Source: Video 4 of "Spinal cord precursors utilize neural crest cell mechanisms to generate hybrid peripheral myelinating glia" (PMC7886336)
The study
The authors use live imaging and genetics in zebrafish to ask where motor exit point (MEP) glia come from and what controls their development. MEP glia are neural tube-derived glia found on spinal motor nerve roots.

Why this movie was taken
It is the foxd3 overexpression test. foxd3 mRNA was injected at the one-cell stage into foxd3:mcherry;nkx2.2a:megfp;nkx2.2a:nls-egfp embryos; a separate movie shows a control. Green: membrane and nuclear GFP driven by nkx2.2a sequences (lateral floor plate of the spinal cord and its derivatives, including perineurial glia). Magenta: foxd3:mCherry (MEP glia and neural crest-derived cells). The authors identify MEP glia as cells with both markers. Three panels: GFP, mCherry, merge (right). A white arrowhead in the middle panel marks a cell the authors follow. Spinning disc confocal, living anaesthetised embryo, one image every 15 min from 50 to 72 h post-fertilization, played at 10 frames per second; the file contains repeated frames. No clock or scale bar visible; scale not given.

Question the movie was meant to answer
In a foxd3 mRNA-injected embryo, how many cells carry both markers, where are they, and what do they do over time?

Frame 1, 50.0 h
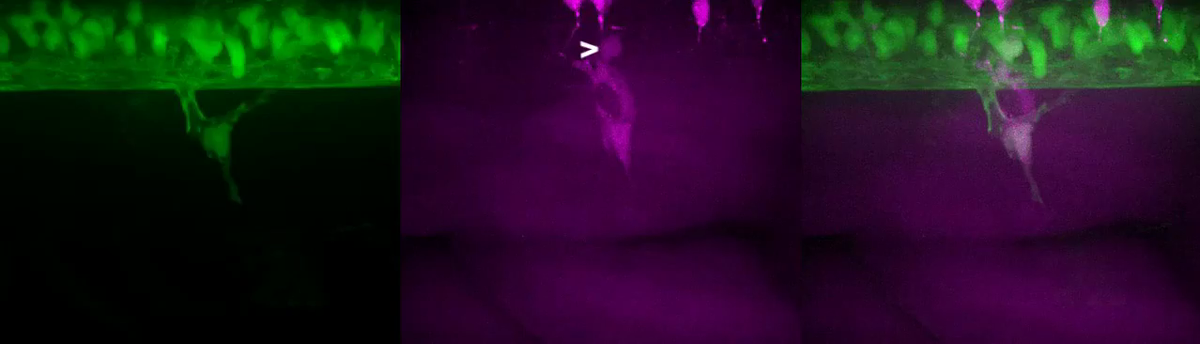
This is a spinal motor root in a living zebrafish: the ventral spinal cord, the motor exit point at its lower edge, and the periphery where motor axons, unlabelled here, run toward muscle. From other work, MEP glia leave the cord through this exit point, divide along the root and myelinate its axons, and they keep oligodendrocyte progenitors from leaving (PMC4181976). Perineurial glia, also nkx2.2a-expressing and from the lateral floor plate, exit to ensheath the nerve. Foxd3 is a transcription factor best known from neural crest, so extra foxd3 mRNA asks whether it can push nkx2.2a-lineage cells toward a double-positive, MEP glial state.

At 50 h, at least one such cell is already outside: its body carries both reporters just below the cord, with a side arm reaching back to the cord edge and a longer process extending ventrally, probably along the root axons. Two GFP-labelled strands join the exit point to this cell and could belong to it or to a cell still inside. The arrowheaded cell is that candidate: it hangs, rounded, from the row of bright lateral floor plate cells, with faint foxd3:mCherry matching its outline. That fits a precursor expressing foxd3 before exit, though superimposed cells could also give this overlap. The intense mCherry cells higher up lack clear GFP and are teardrop-shaped with thin, beaded ventral processes, so they are more likely neurons than migrating crest. Whether two candidate cells is more than normal requires the control.

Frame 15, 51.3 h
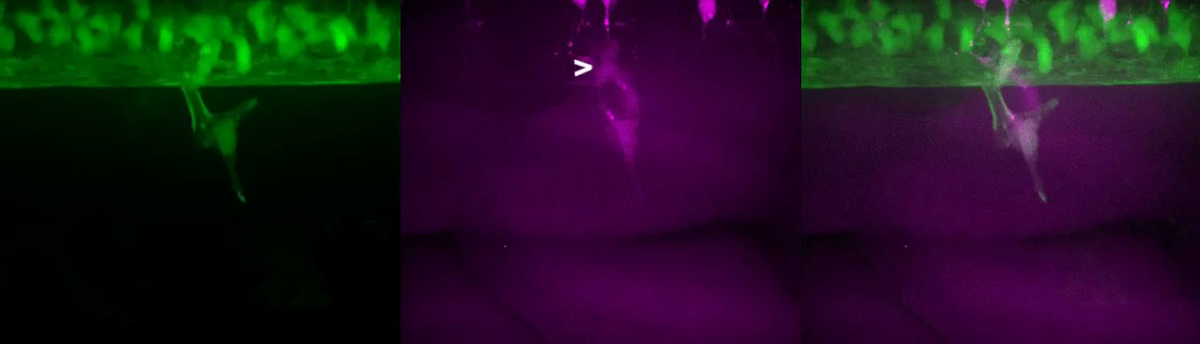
The arrowheaded cell is probably reshaping to leave the cord. Its GFP-labelled outline, rounded at 50 h, stretches within the first half hour from the lateral floor plate row into a column that reaches the two strands at the motor exit point, and it stays that way. Its foxd3:mCherry stretches with it and runs into the signal below, but its body remains inside the cord, so exit has not happened yet. Such stretching would fit a cell polarising toward the root, possibly following axons or the glia already outside; one or both strands may already be its leading process.

The double-positive cell outside holds its place and does not divide. Its ventral process barely lengthens, though foxd3:mCherry becomes detectable along it, probably as cytoplasm fills it or it comes into focus. Its side arm, which had reached back to the cord edge until 51.2 h, shortens to roughly half by 51.3 h but is still a clear arm, suggesting the cell is testing its surroundings rather than fully anchored.

The curved mCherry stretch between the two cells shows little GFP, so a crest-derived cell may also lie at the root and contribute to the overlap.

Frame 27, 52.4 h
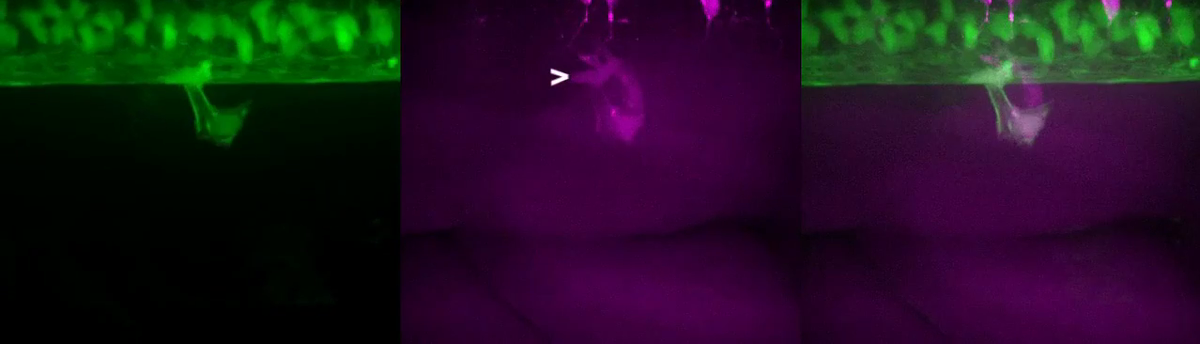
The arrowheaded cell detaches from the lateral floor plate row and moves down to the motor exit point. Its GFP-labelled column shortens from the top by 51.8 h, opening a gap below the row, and by 52.4 h it has become a low wedge on the cord's ventral edge, continuous with the two GFP strands along the root. This fits a cell drawing its rear toward an anchored front before squeezing through, though its bulk is still inside. Its foxd3:mCherry now fills the matching wedge more clearly, with short fingers behind, strengthening the case for a double-positive cell.

The glial cell outside withdraws. Its ventral process, long until 51.7 h, is about halved by 51.8 h and then collapses into a broad, blunt edge by 52.2 h. The tip stays visible partway through, which favours real retraction over focus loss. Its side arm, already shortened, shrinks to a corner. The cell may be releasing its hold to explore again, or rounding before division; no division is seen.

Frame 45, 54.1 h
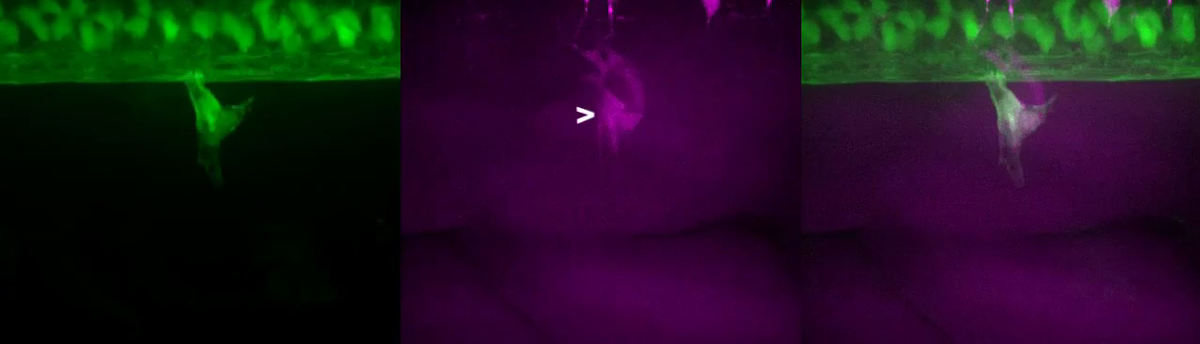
The arrowheaded cell's body leaves the spinal cord, preceded by a process. Until 52.9 h its bulk sits at the exit point. A stub then appears at the foot of the strands by 53.2 h and becomes a long, thin ventral process by 53.5 h, after which the body pours down between the strands. By 54.1 h only a small GFP-labelled tail remains at the cord edge. If the process belongs to this cell, the order suggests that a leading process gains a hold, probably along motor axons, before contraction pulls the body and nucleus through. The strands look like the edges of its path, continuous with the wedge above, but the outer cell touches the same spot and could also have sent the process.

foxd3:mCherry travels with the body: the wedge-shaped patch at the exit point fades as the GFP-labelled bulk leaves, and mCherry builds up around the body below. That favours a double-positive cell over chance overlap. The upper mCherry fingers and the curved stretch stay behind without matching GFP, so they belong to a neighbour.

The outer cell keeps its place and side arm without dividing, leaving two apparent double-positive cells pressed together outside.

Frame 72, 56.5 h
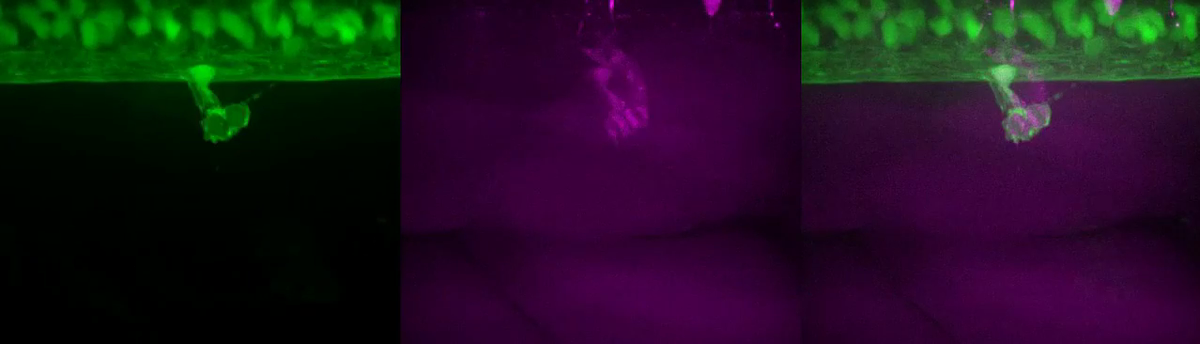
The outer double-positive glial cell divides on the root. The ventral process first lengthens until about 54.9 h, while the side arm stretches into a thin thread reaching the cord. Between 55.3 and 56.1 h the process withdraws and the cell balls up, its GFP-labelled membrane becoming a bright, ruffled rim. At 56.1 h a dark band crosses its foxd3:mCherry, and by 56.5 h each of two rounded, side-by-side profiles has its own dark band, with membrane between them. Cytoplasmic mCherry excluded from condensed chromosomes would look like this, first as a single plate and then as two separating sets, so this is mitosis ending in cytokinesis. Both daughters carry mCherry and so keep the double-positive state. The thread persists, now thin and beaded, probably as a retraction fibre.

The ventral process is absorbed as this cell rounds, which suggests it was this cell's, although the arrowheaded cell moves back at nearly the same time.

The brighter arrowheaded cell stays above until 56.1 h and then backs up into the exit point, where its bright body sits by 56.5 h. A compact foxd3:mCherry patch appears with it, while both signals drop where it had been. That makes its exit reversible and supports its double identity.

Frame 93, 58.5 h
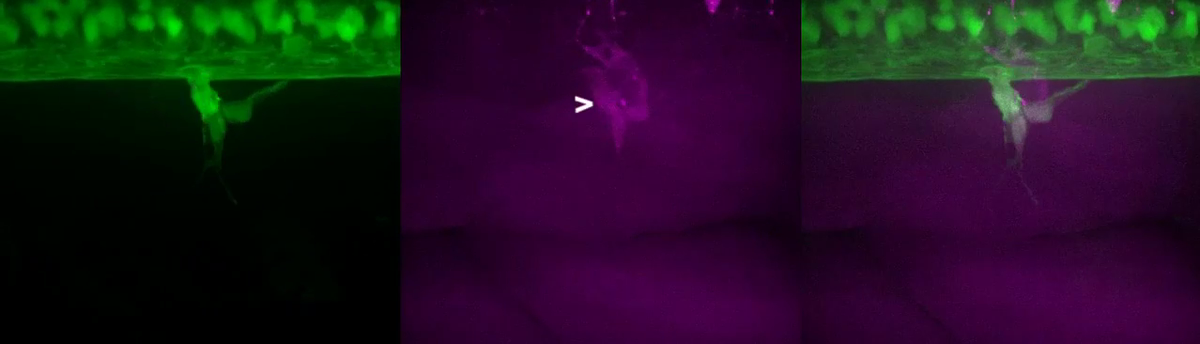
The two daughters, of similar, moderate GFP brightness, respread along the root. A straight, bright membrane contact separates them at 56.8 h and fades as they pull apart by about 58.1 h. They inherit different parts of the mother's territory. One regrows the side arm to the cord by 57.5 h, along the line of the beaded thread, as if the retraction fibre guided respreading. The other elongates ventrally. A strand from the arrowheaded cell runs beside it and meets its tip in a fork, and a fine process extends well beyond by 58.5 h, probably exploring along motor axons; either cell could own it. Both daughters carry foxd3:mCherry, so the double-positive state outlasts division.

The brighter, arrowheaded cell slides back out by 56.8 h and settles just outside the exit point, keeping a stalk to the cord. Only one bright body is present, which confirms a temporary retreat rather than a second arrival. Its foxd3:mCherry leaves the exit point with it and is about as strong as the daughters', though the cells touch and partly overlap. That leaves three double-positive cells on the root, while the curved mCherry stretch without GFP remains beside them.

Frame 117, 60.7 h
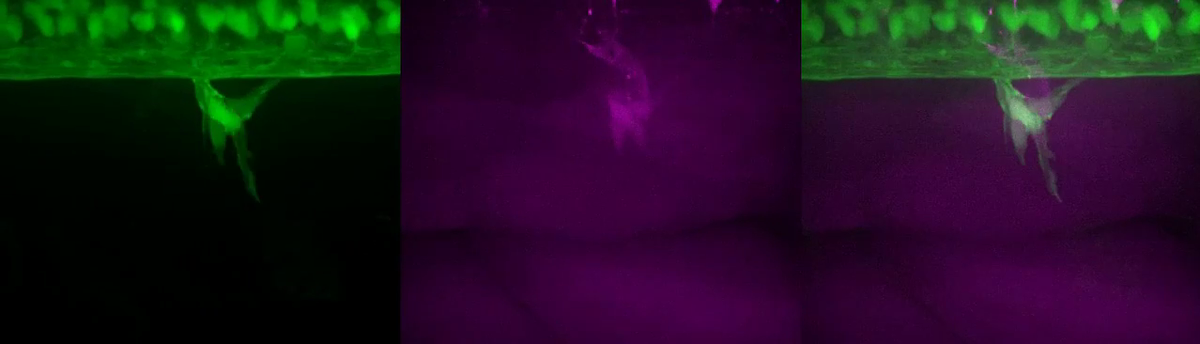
The arrowheaded cell changes its route along the root, apparently swapping one leading process for another. Until 59.9 h its bright GFP-labelled body stays just outside the exit point, while a thin strand runs down one side of the lower daughter. The fine extension beyond their shared tip has already gone by 58.8 h. By 60.3 h a new process emerges between the two daughters. By 60.7 h it has lengthened sharply, the body has slid diagonally behind it, and the older strand has shortened. The stalk at the cord thins into a trailing tail. As in its first exit, a process precedes the body, probably gaining a hold before contraction pulls the body along.

The daughters hold their places, one keeping its arm to the cord; neither divides. Strong foxd3:mCherry now coincides with the arrowheaded cell's new position, supporting a third double-positive cell, though overlap with the daughters remains possible.

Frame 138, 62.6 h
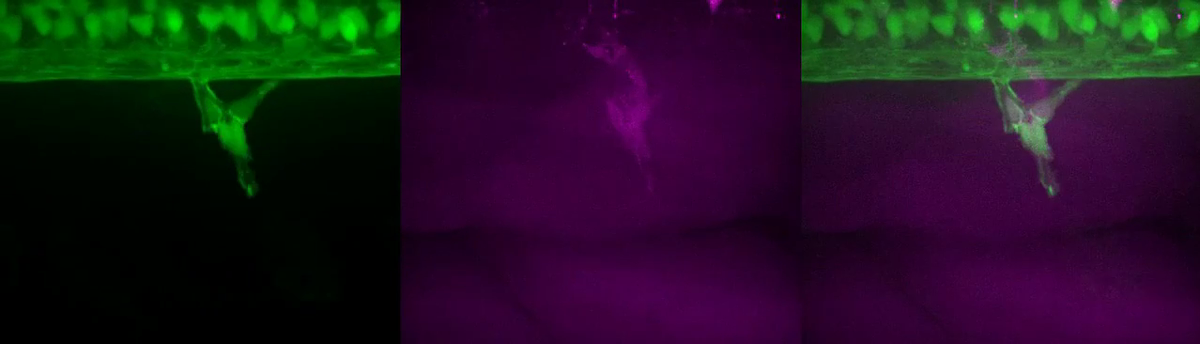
The arrowheaded cell squeezes between the two daughters and becomes the most ventral glial cell on the root. Its bright GFP-labelled body slips through mostly by 61.3 h, then creeps further down. The leading process hardly lengthens after 61.0 h and ends shorter and blunter, with a ruffled tip, so the body is catching up with a front that has stalled. A thin bright line back toward the exit point may be its trailing tail or a daughter's membrane.

The lower daughter gives ground: its ventral end pulls back to a blunt, bright edge near the exit point, and the old strand beside it vanishes by 61.6 h. The two cells may be repelling each other by contact, or competing for the same axons. The other daughter keeps its arm to the cord. None divides.

By 62.0 h foxd3:mCherry follows the arrowheaded cell's body and leading process beyond the daughters, where no other cell overlaps it, which makes it a third double-positive cell. The retreating daughter keeps its own mCherry, about as strong as the arrowheaded cell's, so giving way does not mean losing the MEP glial marker.

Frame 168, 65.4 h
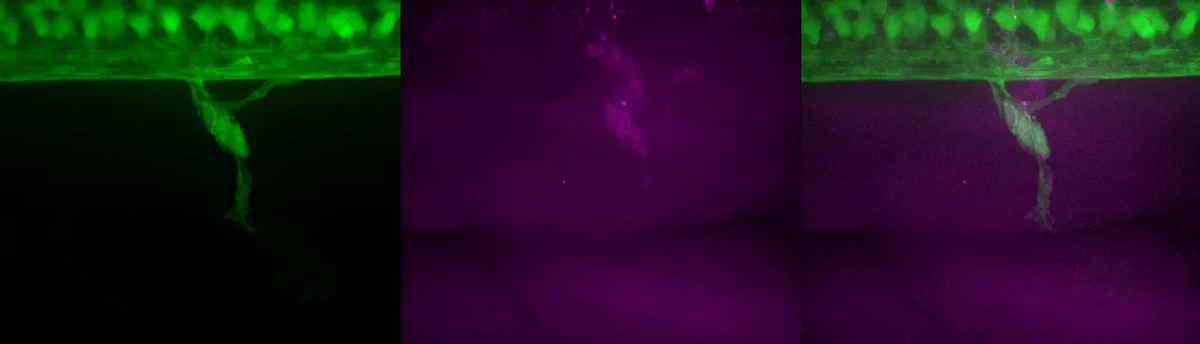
The glia on the root part ways, with one daughter leaving the column while the arrowheaded cell resumes probing ventrally. The daughter with the side arm slides along that arm: its GFP-labelled body leaves the cluster by 63.5 h, nears the cord edge by 64.0 h and leaves only a thin strand by 65.4 h. A faint foxd3:mCherry streak travels with it and ends as a patch across the cord's edge at the arm's far end, where GFP also thickens just below the edge. The arm therefore seems to have served as its leading process. GFP on the outer face of the edge fits a cell flattening along the cord's surface better than re-entry, though overlap in depth cannot exclude it. The GFP-bright spot moving inside the cord above appears by 64.1 h, while this daughter is still outside, so it is another cell or process.

The arrowheaded cell's ventral process first shortens into a broad stub by 64.0 h, then roughly doubles in length between 64.5 and 65.4 h and splays at its tip. Its body stays put and becomes spindle-shaped, so this is probably exploration, perhaps along axons, without translocation yet. The other daughter stays packed above it, separated by a membrane line. No cell divides, leaving two double-positive cells on the root.

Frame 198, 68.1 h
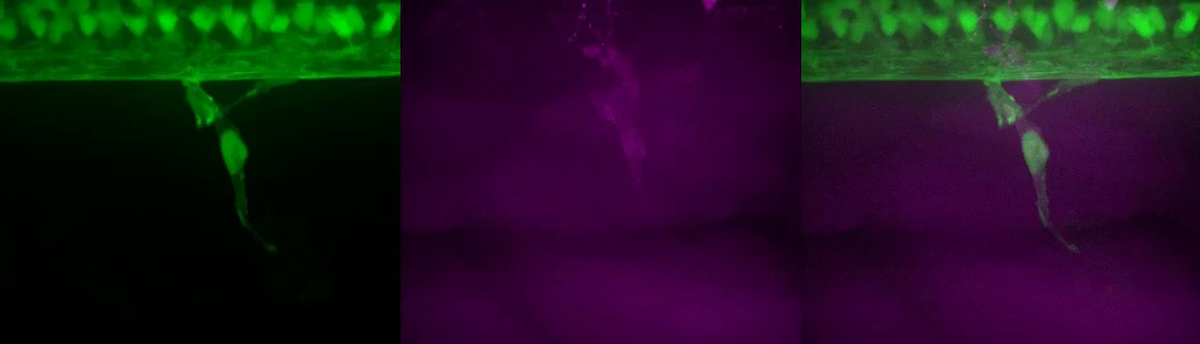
The arrowheaded cell extends its front, and its nucleus follows and then partly recoils. Its splayed tip persists until 66.3 h, then sends out a fine extension by 66.8 h that bends away from the original line and is longer by 67.2 h. It holds afterward, which suggests the cell prefers one track, perhaps an axon branch, over broad probing. The bright oval, probably the GFP-filled nucleus, slides more than half its length within a dimmer membrane sleeve and is most elongated around 67.7 h. By 68.1 h it has rounded again and slipped back by over a quarter of that distance, as if it had been pulled forward and tension then eased.

The membrane contact with the upper daughter gives way to a pale stalk by 67.2 h. That daughter stays at the exit point, compacts and ruffles its ventral edge by 68.1 h, without following or dividing. The arm to the cord persists and meets the root where the two cells join, so one of them may contribute to it. At its far end the departed daughter's faint foxd3:mCherry patch and thin GFP layer stay in place, so that cell has probably settled at the cord edge.

foxd3:mCherry follows the arrowheaded cell's body and ventral process, well clear of its neighbours, which supports its double-positive identity.

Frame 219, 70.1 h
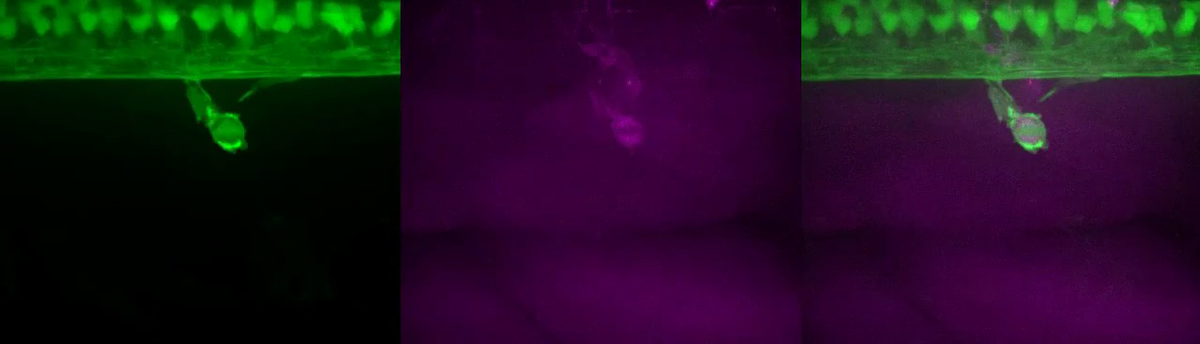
The arrowheaded cell gives up its ventral process and rounds up to divide. Its bent ventral tip is gone by 68.4 h, the process shrinks to a stub by 69.1 h and is absorbed by 69.4 h, while the body draws up toward the upper daughter. By 69.7 h the distinct bright nucleus gives way to nearly even GFP inside a bright membrane rim, as expected if the nuclear envelope breaks down and nuclear GFP spreads. From 69.8 h a dark band crosses the middle of its round foxd3:mCherry outline, across the line of the root, and it persists at 70.1 h. Condensed chromosomes lined up in a plate and excluding cytoplasmic mCherry would give this, as in the earlier division. The cell is therefore in mitosis rather than merely retracting, although cytokinesis is not yet visible. The plate's orientation predicts daughters placed one above the other along the root.

Because mCherry fills exactly the same round outline as GFP, this is strong evidence that the cell is double-positive.

The upper daughter stays at the exit point. The arm's fine link to the root is lost by about 69.7 h, but its cord-side segment persists, favouring the departed daughter as its main owner.

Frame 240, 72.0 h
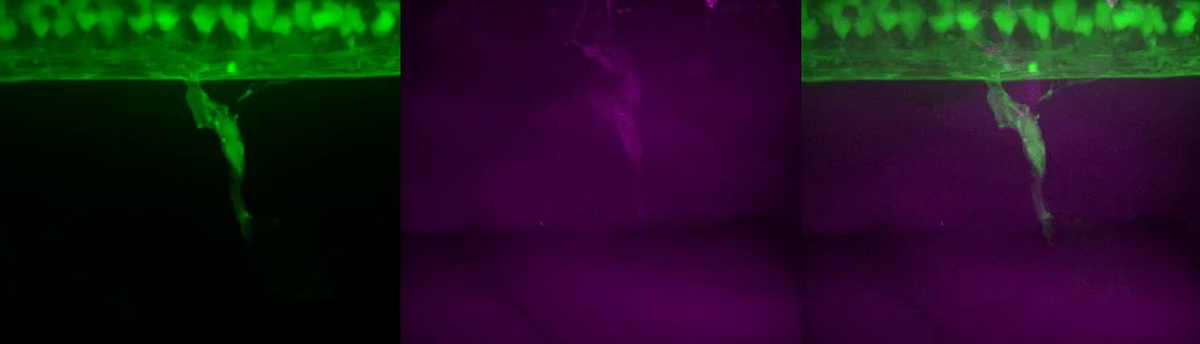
The arrowheaded cell completes its division. By 70.4 h its body pinches into two lobes along the root, each with its own dark band in foxd3:mCherry, as expected once the chromosomes have separated into two sets. A bright GFP-labelled membrane band lies between the lobes by 70.7 h, then thins to a line as the daughters press together and respread. foxd3:mCherry also splits between the lobes, so both daughters inherit the double-positive state.

The daughters behave differently. The ventral one sends out a process by 71.0 h that lengthens quickly to 71.7 h, then slows as its body becomes a spindle, probably re-using the motor axons the mother had followed. The other stays packed against the older daughter at the exit point. foxd3:mCherry dims as the cells spread while the neighbouring curved stretch keeps its brightness, so thinning of the cells is likelier than bleaching.

Two divisions thus leave about three double-positive cells on the root, plus the one that departed along the arm, whose cord-side segment persists. Whether foxd3 raised that number still needs the control.

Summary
Cells of the nkx2.2a lineage leave the ventral spinal cord through the motor exit point and populate the motor root, where their behaviour alternates between probing, moving and dividing. At 50 h one double-positive cell is already outside, and the arrowheaded cell still hangs from the lateral floor plate row. The arrowheaded cell elongates, detaches from that row, reaches the exit point by 52.4 h and is out by 54.1 h. It backs up into the exit point near 56.5 h and slides out again by 56.8 h. The outer cell rounds and divides around 56.5 h, and its daughters respread. From 60.3 h the arrowheaded cell sends a process between them and becomes the most ventral cell by 62.6 h. One daughter leaves along its side arm to the cord edge by 65.4 h. The arrowheaded cell extends ventrally, rounds near 69.7 h and divides around 70.4 h. At 72 h its ventral daughter has a long process, probably along the unlabelled motor axons.

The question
The movie answers for this root. I count two double-positive founders: one outside at 50 h, and the arrowheaded cell, which exits by 54.1 h. Each divides once, leaving about three cells on the root at 72 h, plus one that departed to the cord edge. They migrate, probe and divide close to the exit point, as the frames at 50.0, 54.1, 60.7, 65.4 and 72.0 h show. Double identity is well supported for the arrowheaded cell: foxd3:mCherry leaves the exit point with it, returns with it at 56.5 h, follows it beyond its neighbours and fills its outline in mitosis. A neighbouring mCherry stretch without GFP, probably crest-derived, still complicates overlap near the exit point. In the control movie, which the authors describe as a single MEP glial cell leaving and dividing, a double-positive cluster is outside from the first frame, and at least two divisions follow on that root. So the final number here is not clearly higher than in the control; what stands out is a second founder seen leaving the cord. One root per condition cannot show that foxd3 caused this; counts across embryos are needed.

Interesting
1. Exit is reversible. The arrowheaded cell leaves, then its body returns to the exit point near 56.5 h, just as the outer cell rounds to divide. Commitment may therefore depend on holding the root, or the rounding neighbour may push it or loosen its grip. Return of the same cell is fairly sure, because both reporters move together; the cause is a guess. Labelling axons and blocking division would test it.

2. The dividing outer cell keeps a thin thread to the cord, and a daughter regrows its arm along that line. Retraction fibres may preserve a cell's territory through mitosis. The sequence is fairly clear, but guidance is a guess, because both could follow an unseen axon. Laser-cutting the thread during rounding would test this.

3. One daughter leaves along the arm, and its foxd3:mCherry patch then stays at the cord edge until at least 69 h, with a thin GFP layer just below. Spreading on the cord's surface is likelier than early death, and re-entry is not excluded. The GFP-bright spots inside the cord near 65 h and at 72 h are probably unrelated: the first appears while this daughter is still outside. Moderate confidence. Single-cell tracing with finer depth sampling would settle where it goes.

